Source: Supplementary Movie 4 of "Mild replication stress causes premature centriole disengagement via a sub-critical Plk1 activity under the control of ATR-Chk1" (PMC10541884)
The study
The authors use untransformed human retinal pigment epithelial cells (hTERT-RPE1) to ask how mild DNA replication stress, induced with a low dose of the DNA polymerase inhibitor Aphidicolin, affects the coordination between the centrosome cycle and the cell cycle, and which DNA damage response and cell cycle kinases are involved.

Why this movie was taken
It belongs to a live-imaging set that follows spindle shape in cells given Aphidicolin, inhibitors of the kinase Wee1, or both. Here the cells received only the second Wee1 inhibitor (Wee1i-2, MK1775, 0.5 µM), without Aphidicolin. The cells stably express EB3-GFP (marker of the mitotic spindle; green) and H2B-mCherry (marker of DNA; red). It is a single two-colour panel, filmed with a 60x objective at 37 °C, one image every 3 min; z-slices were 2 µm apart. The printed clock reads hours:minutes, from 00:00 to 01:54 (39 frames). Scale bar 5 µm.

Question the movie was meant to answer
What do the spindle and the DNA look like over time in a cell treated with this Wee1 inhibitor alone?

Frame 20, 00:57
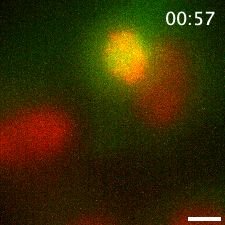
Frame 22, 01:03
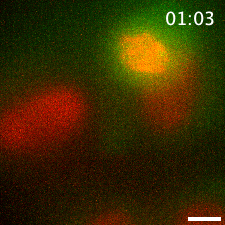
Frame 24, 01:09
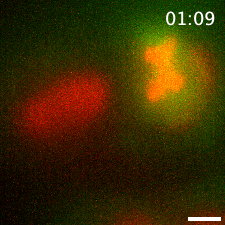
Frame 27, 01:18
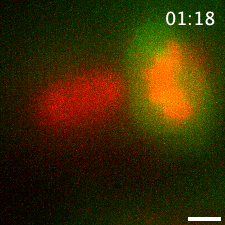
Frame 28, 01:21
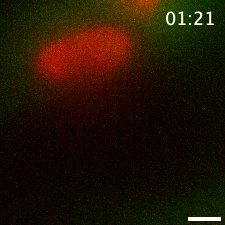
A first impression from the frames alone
Chromosome sets separate only briefly and then come back together in view. Frames: two parallel bars with centres about 5 µm apart at 01:12 are a single bent, still condensed band by 01:18. In between, by the earlier notes, they pivoted into a V. The gap closes at a stage when anaphase B normally widens it. Established: the sets should move further apart while the spindle elongates; CDK1 is normally switched off by cyclin B destruction, and renewed inhibitory phosphorylation by Wee1 can reinforce that exit; in other work, keeping CDK1 active in anaphase lets segregated chromosomes move back toward the midzone. Inference: with Wee1 inhibited, mitotic exit may be less firmly locked, giving weak or partly reversed anaphase. Bridges from under-replicated DNA could also pull the sets together. The simplest rival is two well-separated sets overlapping as the division axis tilts, since this spindle had tipped repeatedly.

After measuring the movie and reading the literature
Parted chromosome sets pivot until inner ends touch
In the single filmed cell given only this Wee1 inhibitor, the two parted chromosome sets swing into a V whose inner ends touch in the flat image, while their centres are not shown to come back together.

The deciding tests cannot be run: there is no z-stack, no frame of the sets after 01:18, no CDK1 readout and no second cell given MK1775 alone. All claims concern 1 cell and 1 event.

The appearance is real: two bars at 01:12, a V at 01:15, one bent band at 01:18. But the two sets mainly pivot. Their inner ends meet while the outer ends move apart, and the angle between them rises from 38 to about 75 degrees. The distance between centres stays near 4.5-4.7 µm. From 01:12 to 01:18 it changes by +0.3 to -1.0 µm depending on the brightness cut, in a partly saturated image. Most cuts give a small fall, and the EB3 foci also close from about 7.9 to 7.0 µm, so a slight true approach is not excluded.

The DMSO cell (1 of 1) shows a similar pivot at about 12 µm separation, so its ends never touch. There the pivot comes later, about 18-24 minutes after anaphase onset against 6-9 here, which counts against a simple match. The MK1775 cell rolled before anaphase: its plate aspect fell from 3.15 to 1.06, while the DMSO plate stayed above 2.2. An idealised model shows that sets 4.7 µm apart, pivoted as seen and tilted by 20 degrees, close at the inner ends and stay open outside. Pivot alone only partly closes the gap. Tilt during anaphase is therefore inferred, not seen.

A Wee1-specific reversal gets little support. It is absent in 0 of 2 other readable Wee1-inhibitor cells, that is, neither shows it. The largest approach in view, 10.4 to 5.3 µm, is in the Aphidicolin cell without Wee1 inhibitor, though at the frame edge.

What stays odd is the small separation: at most 4.7 µm in view, against 9.0-13.5 µm in 4 of 4 measurable cells. The plate is also short. A truly short anaphase or a steeply tilted one could each explain it.

Fig. 3A shows this cell only to 01:12, and the paper counts multipolar spindles only; Fig. S2A was not available. Nearest published work reports prolonged CDK1 substrate phosphorylation and bridges after WEE1 inhibition in RPE1 cells, without rejoined sets in the passages read. I score this as a geometric effect in a flat image, not a discovery.

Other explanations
1) Normal 12 µm separation steeply tilted. The model needs about 65 degrees of tilt to show 5.1 µm and then closes the inner gap, so it is possible; but set widths of 3-4 µm at 01:12 look nearly edge-on. About 15%.
2) Truly short separation in a small cell (plate 7.1-7.6 µm against 9.3-11.9 µm in 3 of 3 other cells). Not exclusive of the pivot. About 45%. Untested without z.
3) True 3D reversal from persistent CDK1 activity. For: bright cores approach by 0.3-1.0 µm at thresholds 200-230, EB3 foci 7.9 to 7.0 µm; WEE1 inhibition prolongs CDK1 substrate phosphorylation in RPE1. Against: 0 of 2 other readable Wee1-inhibitor cells; outer ends separate. No CDK1 or cyclin readout. About 8%.
4) DNA bridges pulling the sets. For: bright neck at 01:09 (minimum 240-247 at x=160-165); valley never reaches background. Against: no resolved thread at 01:12. No PICH/BLM stain. About 7%.
5) Furrow regression: left indentation becomes shallower by 01:18 but no deep furrow was ever seen. Cannot tell.
6) Splice or drift: frames 24-27 change smoothly; the jump is at frame 28, after the event.

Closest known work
Nearest, opened in passages: PMC13354794 (RPE1, WEE1 inhibitor AZD1775 = MK1775): prolonged CDK1 substrate phosphorylation, delayed INCENP at the midbody, more micronuclei and chromatin bridges. Same cells and drug; no rejoining of sets in the passages read. Left as new: only an unproven pivot with short separation in one cell.
PMC5650293 (passages; HeLa, MK-1775): delayed metaphase exit with spindle collapses, some exit without segregation; different line and stage.
PMC6706241 (passages): CDK1 active in anaphase; non-degradable cyclin B impairs spindle elongation in Drosophila S2 cells.
PMC6959978 (passages): telophase reorientation of the division axis in mouse epidermis; related geometry, different tissue.
PMC5839792 (passages): Wee1 inhibitor shortens metaphase and alters spindle motion in Xenopus.
Abstract only: PMC6598993, partial reversal of segregation after DNA breaks in yeast; PMC8098747, blocked human spindle elongation without EG5 and KIF4A.

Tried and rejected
First two-component fit at thresholds 150-180 included the neighbour nucleus or failed to separate sets, giving false 10 µm distances at 150; replaced by a restricted region and threshold sweep. Discarded fits: Movie 1 frame 23 and Movie 3 frame 29 (faded daughters). Mutual angles in Movie 3 are unreliable because the sets are compact. Movie 2 distances are affected by the frame edge and touching sets. Furrow profile too shallow to judge. The same gap measure does find open gaps in DMSO (9.1 µm), so it works on a visible case. Steep tilt alone was my first simple reading; the widths at 01:12 and the model made it less likely. My earlier draft dated the DMSO pivot at 12-21 min after anaphase; the measured 69-77 degree range is at about 18-27 min. Searches 22-24, 32-34 and 38 showed no title or abstract on sets rejoining under MK1775.

